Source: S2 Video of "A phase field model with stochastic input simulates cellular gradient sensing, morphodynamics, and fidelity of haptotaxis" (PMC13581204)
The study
The authors build a computer model of cell migration guided by gradients of surface-bound extracellular matrix (haptotaxis), in which adhesion sites switch on and off at random and feed into signalling and protrusion. Most of the paper is simulation; this movie is a live-cell recording.

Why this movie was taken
To have a real cell to compare qualitatively with the simulations. One JR20 fibroblast on fibronectin (a coated surface in the legend, a deposited gradient in the methods; gradient direction not given) is imaged by TIRF microscopy, which shows only the zone next to the glass. Left panel: Paxillin-EGFP, marking adhesion structures. Right panel: the same cell, mScarlet-AktPH, a biosensor recruited to the plasma membrane by phosphoinositide 3-kinase signalling. Both are in pseudocolour, apparently blue for low and red for high intensity (no colour key in the frames); the area outside the cell is black. The channels were imaged sequentially, every 3 min, from 0 to 27 min. Scale bar 10 µm.

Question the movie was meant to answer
How are adhesions and signalling distributed in a migrating fibroblast, and how do they and the cell outline change over time?

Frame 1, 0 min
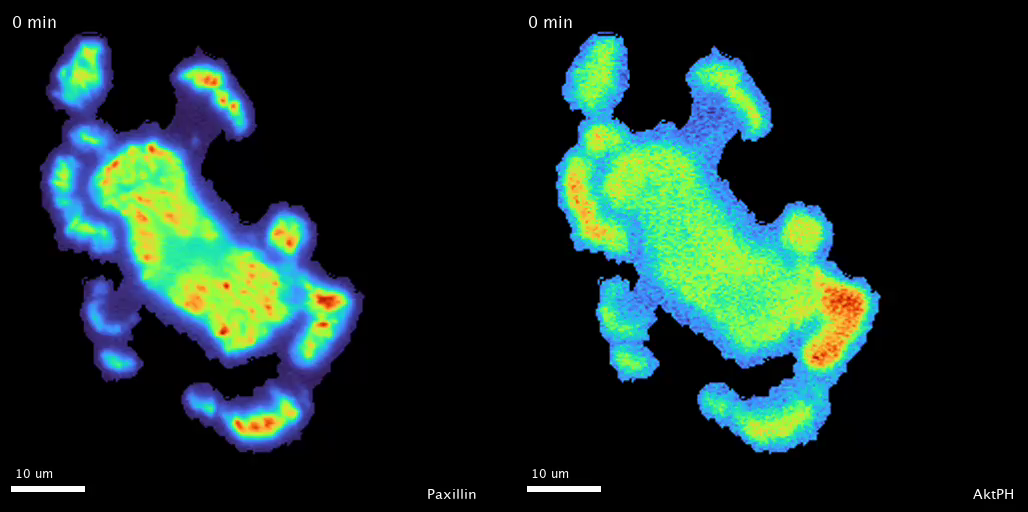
A migrating fibroblast grips fibronectin through integrins, which gather paxillin and other scaffold proteins into adhesions. In fibroblasts generally, adhesions can activate PI3K, whose membrane lipid products recruit AktPH. PI3K and Rac signalling promote branched actin assembly, pushing the edge onto fresh matrix where new adhesions can form. Adhesions also bear actomyosin tension, so they either mature or disassemble. The recording tests how closely adhesions, PI3K signalling and edge movement follow one another in a real cell.

At the start the cell has no single broad front. An elongated body is surrounded by several small contact pads, all still joined to it, directly or through a neighbour, by faint membrane; the dark gaps between them are probably membrane raised beyond TIRF's reach. Paxillin is concentrated in small clusters beneath the body and in most pads, so the cell is anchored on many sides. AktPH is smoother and more selective: it peaks in a bent lobe just beyond one end of the body, with a weaker crescent flanking the opposite end. Other paxillin-rich pads have only moderate AktPH, suggesting that adhesion alone does not set PI3K output, although closer membrane contact could also raise the signal. The strongest lobe is a candidate leading edge, but one frame cannot show whether it is advancing.

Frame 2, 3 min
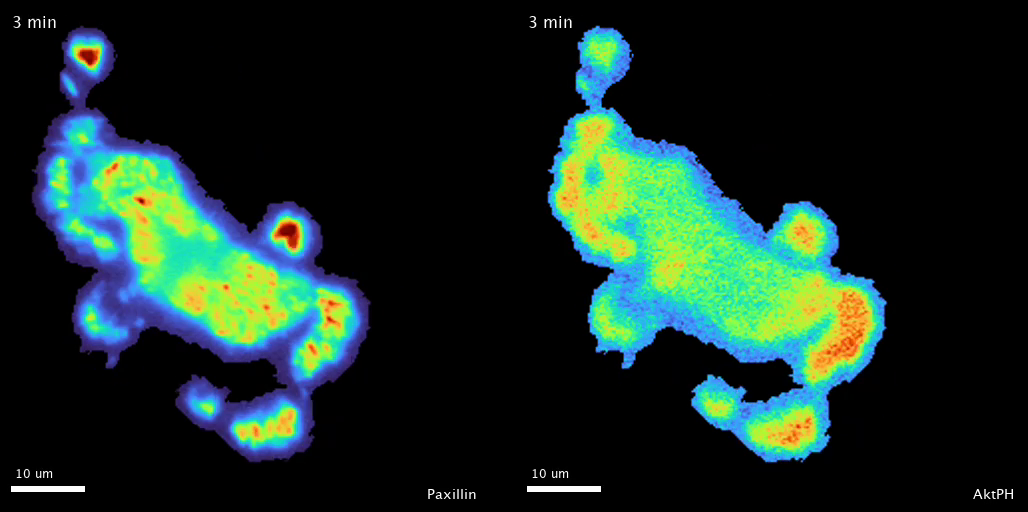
The fibroblast is remodelling its grip selectively, holding the two sides where PI3K signalling is strong and losing one pad where it was moderate. Within 3 min, the paxillin-rich pad beside the upper body and its faint bridge have disappeared, so abundant paxillin did not secure that attachment. Actomyosin pull probably retracted it, although it could have lifted out of TIRF range or been severed and left behind unseen, if the display keeps only the connected cell.

The AktPH-rich lobe and the opposite crescent have each edged outward by roughly 1 µm. The crescent has also largely joined the body, with AktPH spreading across the former gap, as expected if membrane there has settled onto fibronectin. The cell is therefore spreading at both ends and has not yet chosen one front.

Moderate AktPH does not by itself doom a contact. The lowest pad stays and its AktPH climbs by about a quarter, more than in any other pad, while its paxillin dips slightly, so PI3K signalling can rise without added adhesion protein. The farthest upper pad does the opposite: it has shrunk to a compact spot on a thin tether, its paxillin now intense without an AktPH rise, suggesting adhesion proteins condensing in a retracting, perhaps tensioned, contact. The small side pad gains paxillin strongly and AktPH modestly, so the coupling varies locally.

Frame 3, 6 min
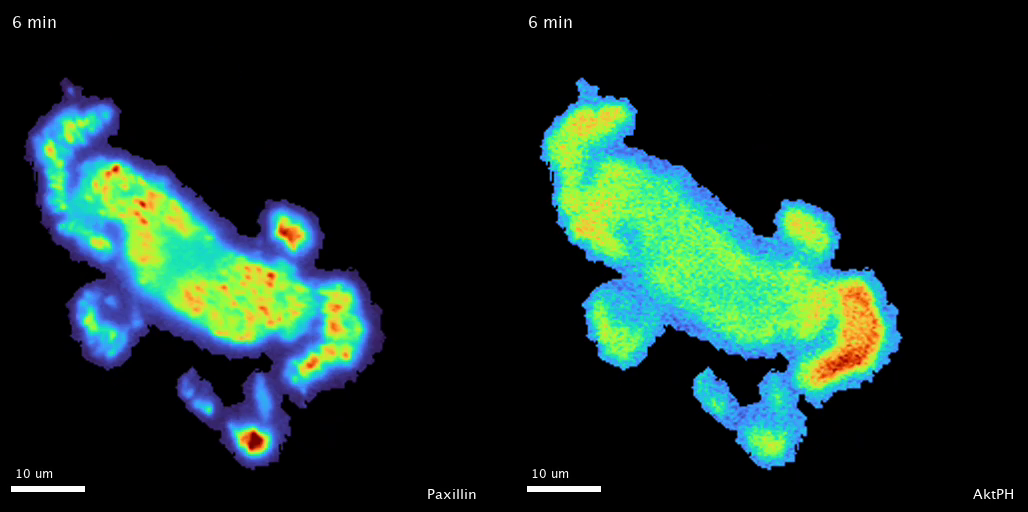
The fibroblast is starting to favour one end, as PI3K signalling and protrusion rise together in the AktPH-rich lobe. Its outer edge has advanced about 2 µm, and AktPH has climbed further, most strongly along its lower arm. Paxillin clusters lie behind this moving edge, consistent with new adhesions feeding PI3K and Rac-driven actin assembly, though 3-min sampling cannot show which leads. The opposite crescent still extends at its upper tip, but its AktPH has faded, so signalling at the two ends is diverging.

The tethered upper pad is gone, leaving a short stub; its earlier compaction with intense paxillin preceded its loss. The lowest pad now follows the same course: its paxillin has shrunk from a band to a dense spot and its AktPH has fallen by about a third, undoing the rise of the previous interval. Only a faint strand of membrane still ties it to the lobe. High paxillin here probably reflects condensation under actomyosin pull rather than active signalling. The small side pad loses both signals, reversing its earlier rise.

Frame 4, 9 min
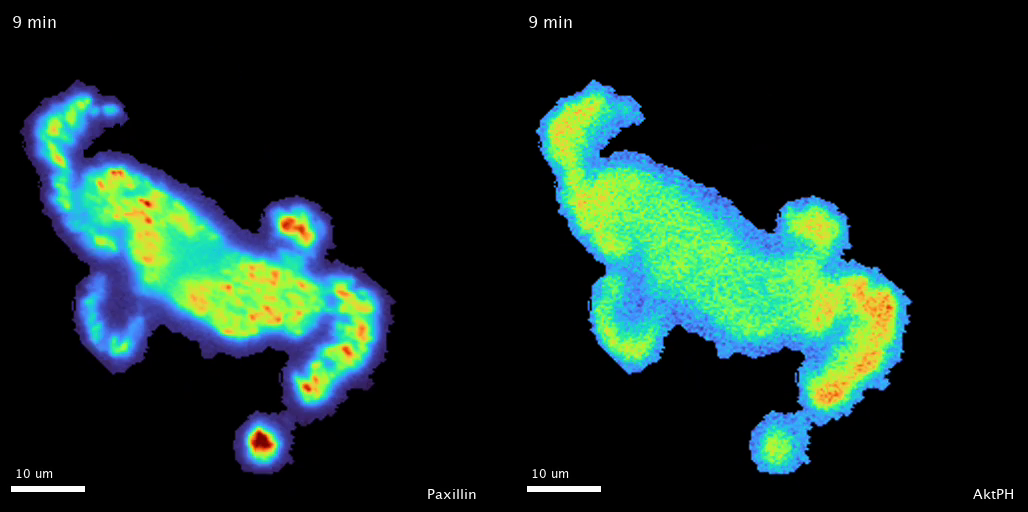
The leading lobe keeps advancing while its PI3K signal falls, so edge movement is not simply proportional to AktPH level. Its outer edge gains another 1 to 1.5 µm and its lower arm lengthens by 2 to 3 µm. The single AktPH peak weakens into patches at the outer shoulder, along the arm and at its tip. AktPH in the body falls by only about 3 to 5%, against some 15% in the lobe, so bleaching explains little of the drop. Paxillin clusters follow the lengthening arm, as expected if new adhesions form on freshly covered fibronectin. Signal drops between lobe and body, probably where adhesions disassemble or membrane lifts.

The lowest pad has lost its side strands and rounded up around its dense paxillin core, with AktPH still modest. The growing arm now meets it directly through a faint bridge, replacing the earlier strand.

The opposite crescent thins, with only slight outward extension. The lower-left pad loses paxillin yet keeps AktPH along its slightly advancing rim, so the two signals can separate in either direction.

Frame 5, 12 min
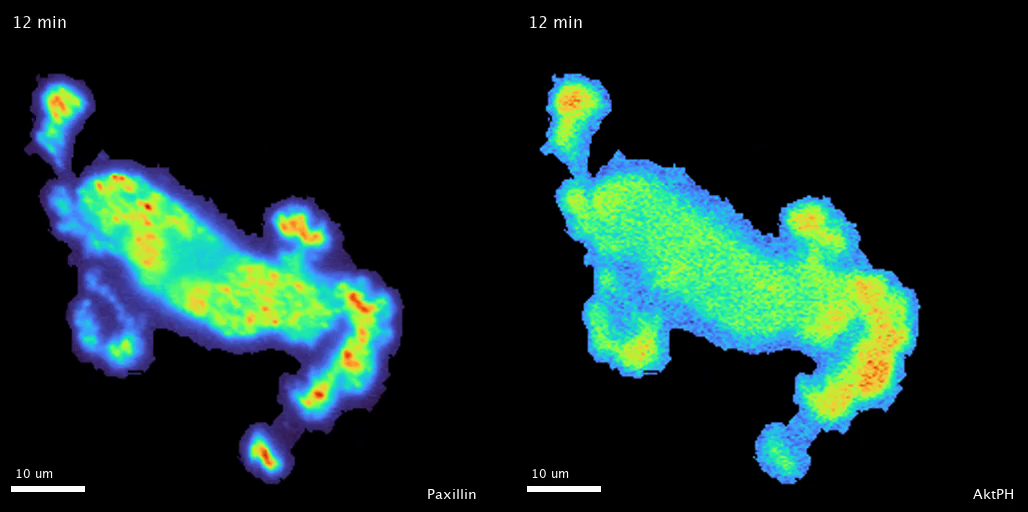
The fibroblast is giving up much of its grip at the end opposite the leading lobe. The crescent there has withdrawn its hooked tip and compacted into a club on a narrow neck, and paxillin is gone from most of its base, so adhesions probably disassembled as actomyosin pulled. Yet both paxillin and AktPH have risen in the club's head. Earlier doomed pads gained paxillin without matching AktPH, so this may be a site of renewed PI3K signalling, or simply membrane and adhesions gathered into a smaller contact.

The leading lobe advances another 1 to 1.5 µm. Paxillin clusters stay near their previous positions while the edge moves on, leaving a wider paxillin-poor margin, as expected if protrusion runs ahead of adhesion maturation. AktPH shifts from the shoulder into the arm and now joins the body's signal.

The lowest pad's bridge has broadened and its paxillin core has stretched into a streak, probably under tension, while AktPH falls. In the lower-left pad, AktPH and paxillin rise together near its slightly advancing lower edge.

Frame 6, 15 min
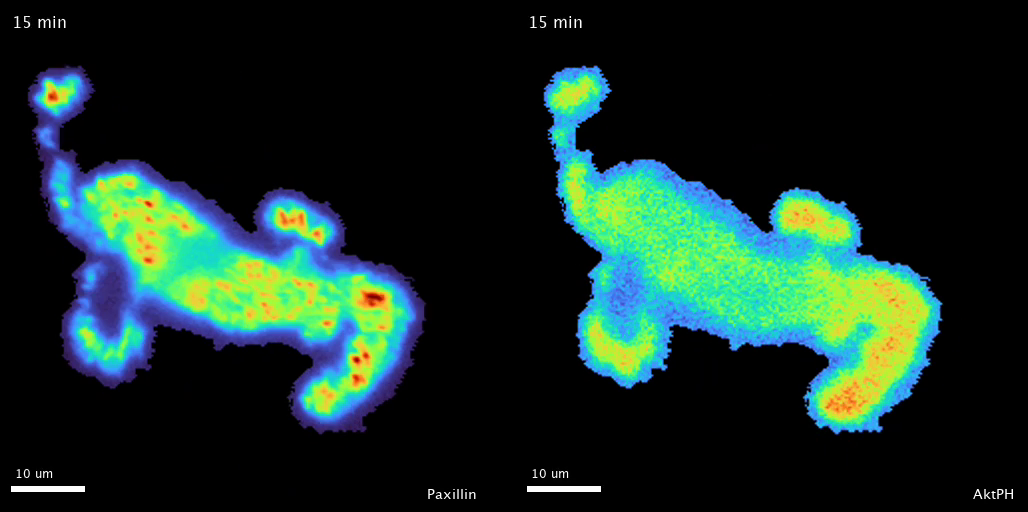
The fibroblast puts more of its advance into the leading lobe, which now makes its largest advance so far, about 2.5 µm at the outer shoulder. A dense paxillin cluster lies roughly 2 µm ahead of its former position. Adhesions are normally fixed to the matrix, so it is probably newly assembled under the advancing edge. AktPH fills much of the gap between lobe and body, so the lobe now reads as a continuous front. Its peak moves to the arm's tip, where paxillin is weaker than upstream, so the strongest PI3K signal is not at the densest adhesions.

The lowest pad has vanished with its bridge, as its streaked paxillin and falling AktPH foreshadowed. The opposite club is shrinking onto a beaded tether: its paxillin stays intense while AktPH drops, favouring compaction over sustained signalling. Still, its outer edge inches outward and its base regains both signals.

The small side pad gains AktPH and advances about 1 µm even as its link to the body thins. The lower-left pad also extends, with both signals along its rim.

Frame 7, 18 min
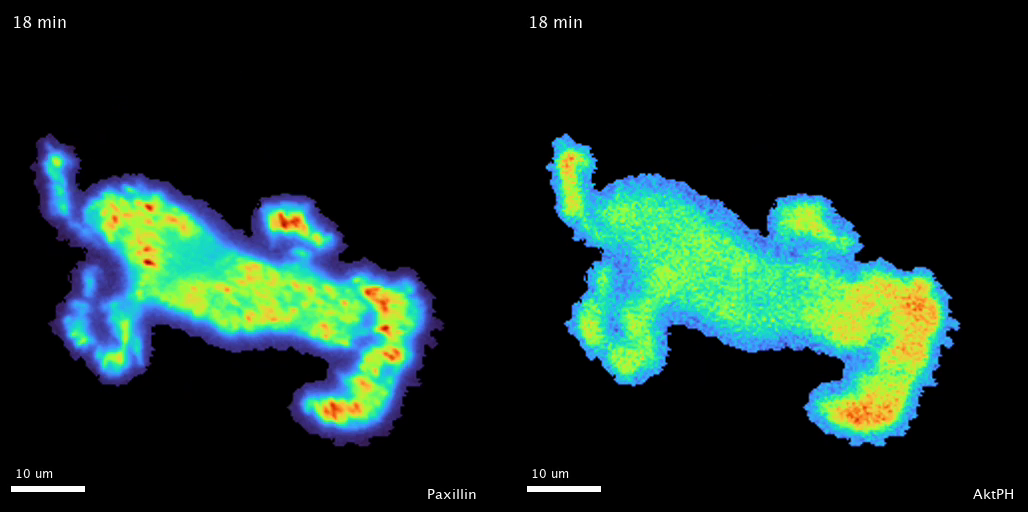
The fibroblast has broken from its far rear attachment while its front advances again, so it is becoming more clearly polarised. The opposite club's paxillin-dense head has disappeared, shortening that end by about 9 µm within 3 min, as expected if actomyosin tension broke its last anchor or snapped the beaded tether and stranded it. The short stub left behind has high AktPH but only modest paxillin, perhaps from membrane bunching or a fresh PI3K burst. The nearby upper body edge also withdraws about 1.5 µm.

The leading lobe gains 2 to 2.5 µm at its outer side, with AktPH rising along that side and staying high in the arm's tip. A chain of paxillin clusters now lines the front, several beyond earlier positions. At the tip, paxillin has risen after AktPH peaked there, so adhesion build-up can follow signalling locally.

The small side pad condenses paxillin as its AktPH falls, the pattern seen before other losses. The lower-left pad divides into two limbs, and AktPH drops along its lower rim.

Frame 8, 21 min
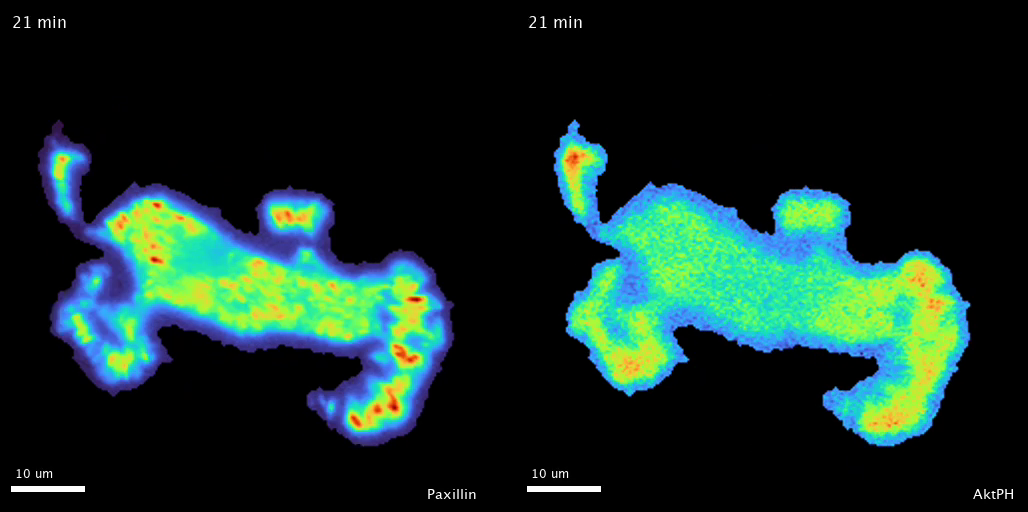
The fibroblast still advances at its main front but shifts its effort within it, and PI3K signalling revives on the opposite side, so polarity is not settled. The lobe's outer side gains about 2 µm and its upper shoulder bulges out by a similar amount, with the remaining AktPH peaks near that bulge. A dense paxillin cluster again appears ahead of earlier ones. The arm's end, where AktPH recently peaked, loses both signals, narrows to a hook and draws back about 2 µm, so strong PI3K output and the paxillin that followed did not stabilise that protrusion.

The lower-left pad extends about 1 µm along its lower rim and its limbs merge there. AktPH and paxillin both rise across the pad by a similar proportion, so signalling and adhesion are strengthening together rather than one clearly leading. The rear stub also widens at its head and extends a thin tip as both signals climb. That joint rise could be renewed PI3K activity at a reinforced contact, or simply membrane and adhesion proteins bunching closer to the glass; its neck is meanwhile thinning as the upper body withdraws.

The small side pad loses some paxillin but survives, so condensation does not always precede detachment within 3 min.

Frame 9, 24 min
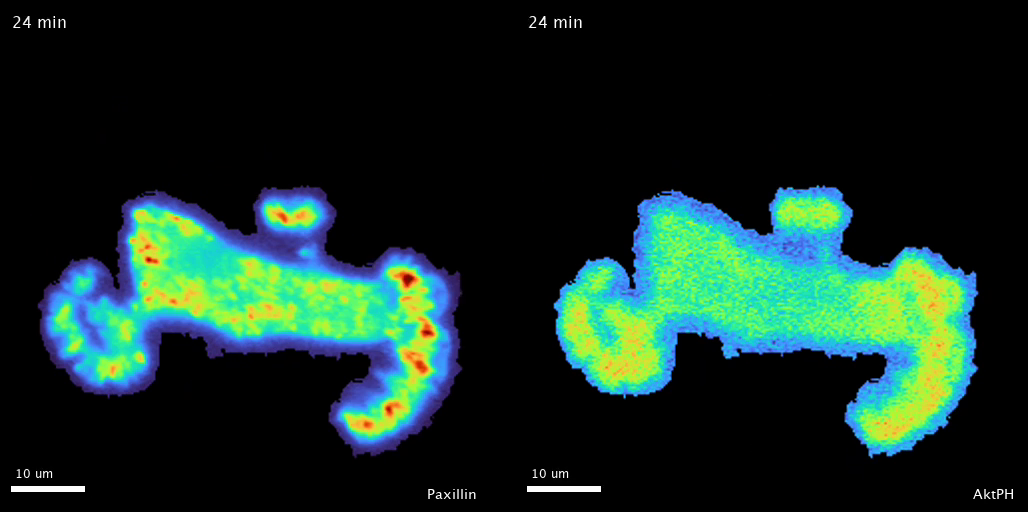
The fibroblast loses its last far rear contact and pushes outward on both sides. The rear stub had the brightest AktPH in the cell and had just widened, yet it has now disappeared with its thinning neck. If its signal was renewed PI3K activity, that did not keep it joined to the cell; membrane bunching before release fits equally well. The neighbouring body edge has pulled in to a straight, paxillin-lined side, probably under actomyosin tension.

The leading lobe advances about 1 µm along its outer side and 2 to 3 µm at the shoulder, where AktPH peaked beforehand, consistent with signalling favouring protrusion there. Dense paxillin clusters again sit farther out, behind a paxillin-poor margin. The arm's hooked end, already low in both signals, withdraws by about 3 µm.

The lower-left pad makes its largest advance so far, about 2 µm at its outer rim, after AktPH and paxillin had risen in it. AktPH spreads from its lower rim into both limbs, while a cleft opens between its upper limb and the body. PI3K signalling and protrusion thus persist on both sides.

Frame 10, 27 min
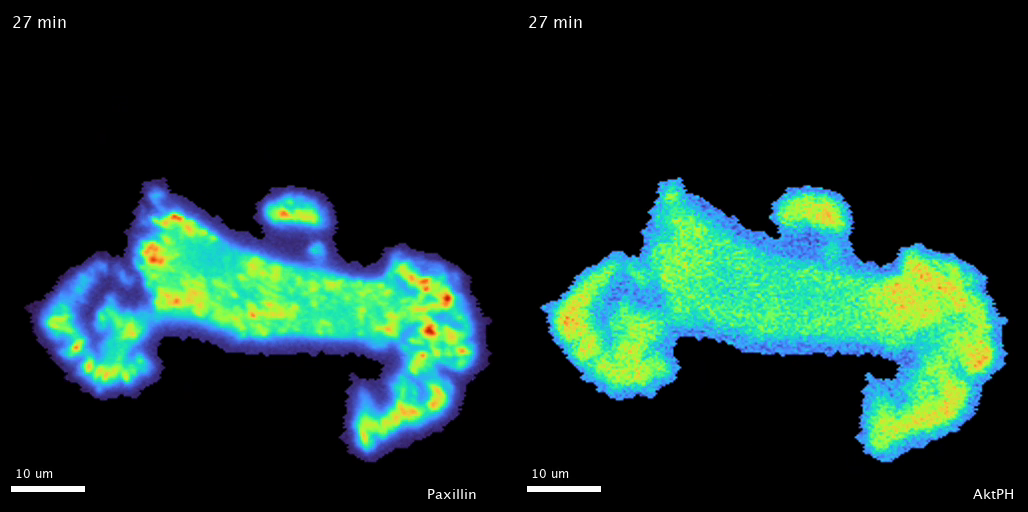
The fibroblast ends the recording still spreading at both ends, with its strongest push at the main front. The lobe's outer side gains up to about 4 µm, the largest advance seen, from an edge already rich in AktPH. One dense paxillin cluster barely moves while new ones appear ahead, as expected if adhesions stay fixed to fibronectin and the edge builds on them. The front also starts to split: AktPH separates into an outer peak and an arm peak, and the edge lags between them. The arm's end pulls back by nearly another 2 µm.

The lower-left pad extends 1 to 2 µm outward, with AktPH strongest at that rim and paxillin clusters just behind. Its cleft closes as weakly labelled membrane rejoins the body. Near the lost rear anchors, a thin, paxillin-poor tip extends about 2 µm while the neighbouring corner withdraws.

PI3K activity and protrusion therefore remain distributed. Around the whole outline, the margins richest in AktPH at 24 min moved out by a median of about 0.7 µm, against 0.2 µm for the poorest, so AktPH marks where the edge will advance, but only imperfectly.

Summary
This fibroblast moves by making fibronectin contacts on several sides and keeping only some. Integrin adhesions gather paxillin and can activate PI3K, which in other work promotes Rac-driven actin protrusion, while actomyosin tension reinforces or breaks contacts. At 0 min an elongated body sits among scattered pads, with AktPH highest in one lobe. That lobe becomes the main front, its outer side advancing about 17 to 18 µm by 27 min, unevenly and fastest at 24–27 min. New paxillin clusters appear behind its moving margin. Other anchors disappear: the pad beside the upper body by 3 min, the farthest upper pad by 6 min, the lowest pad by 15 min, and the former opposite crescent in steps at 15–18 and 21–24 min. The small side pad survives. The lower-left pad spreads about 7 µm outward, mostly after 15 min, as both its AktPH and its paxillin rise. The cell ends with PI3K activity and protrusion at both ends. Fibroblasts elsewhere also move discontinuously, with transient protrusions and abrupt rear retractions (PMC10881163).

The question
The movie answers this partly. The distributions are clear: paxillin forms discrete clusters under the body and in peripheral contacts, while AktPH is smoother and highest in a few peripheral regions (0, 6, 15 min). The outline changes by local advance plus abrupt contact loss (by 3, 6, 15, 18 and 24 min). Margins richer in AktPH tended to advance more over the next 3 min in all nine intervals (rank correlations about 0.2 to 0.6), whereas paxillin showed no such positive trend overall (about −0.1). The link is loose: the rear stub, brightest at 21 min, was gone by 24 min. The missing trend for paxillin fits the view that new adhesions signal for protrusion while mature ones do not (PMC2829041). Causality and haptotaxis remain unresolved: one cell, sequential channels, 3-min sampling, no stated gradient direction, and no membrane control to separate PI3K activity from close contact or bunched membrane. The cell is always shown as one connected piece, so lost contacts may have retracted, lifted, or been severed and left on the glass unseen.

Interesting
1. Several contacts condense paxillin without matching AktPH before vanishing, such as the lowest pad, whose AktPH first rose at 3 min and then fell as its paxillin condensed (6 min, gone by 15). Tension may compact adhesions while signalling fades. Moderately sure of the pattern, less of the cause, since the side pad condensed and survived and the brightest paxillin reaches the top of the display scale. Test: traction-force microscopy with faster imaging, with and without myosin inhibition.

2. The rear stub had high AktPH with modest paxillin at 18 min; both rose by 21 min, then it was lost. This could be a PI3K burst that failed to secure adhesion, or bunched membrane, which would raise both signals. Unsure which. Test: a neutral membrane marker for ratio imaging without cutting out the cell, plus acute PI3K inhibition.

3. The body axis swings by roughly 35 to 40° between 0 and 27 min, toward the line joining the two spreading ends, as upper anchors disappear. Surviving contacts may steer the body mechanically. Sure of the swing, tentative about cause. Test: laser-sever single tethers and track body and nucleus, or confine adhesion to micropatterned islands.

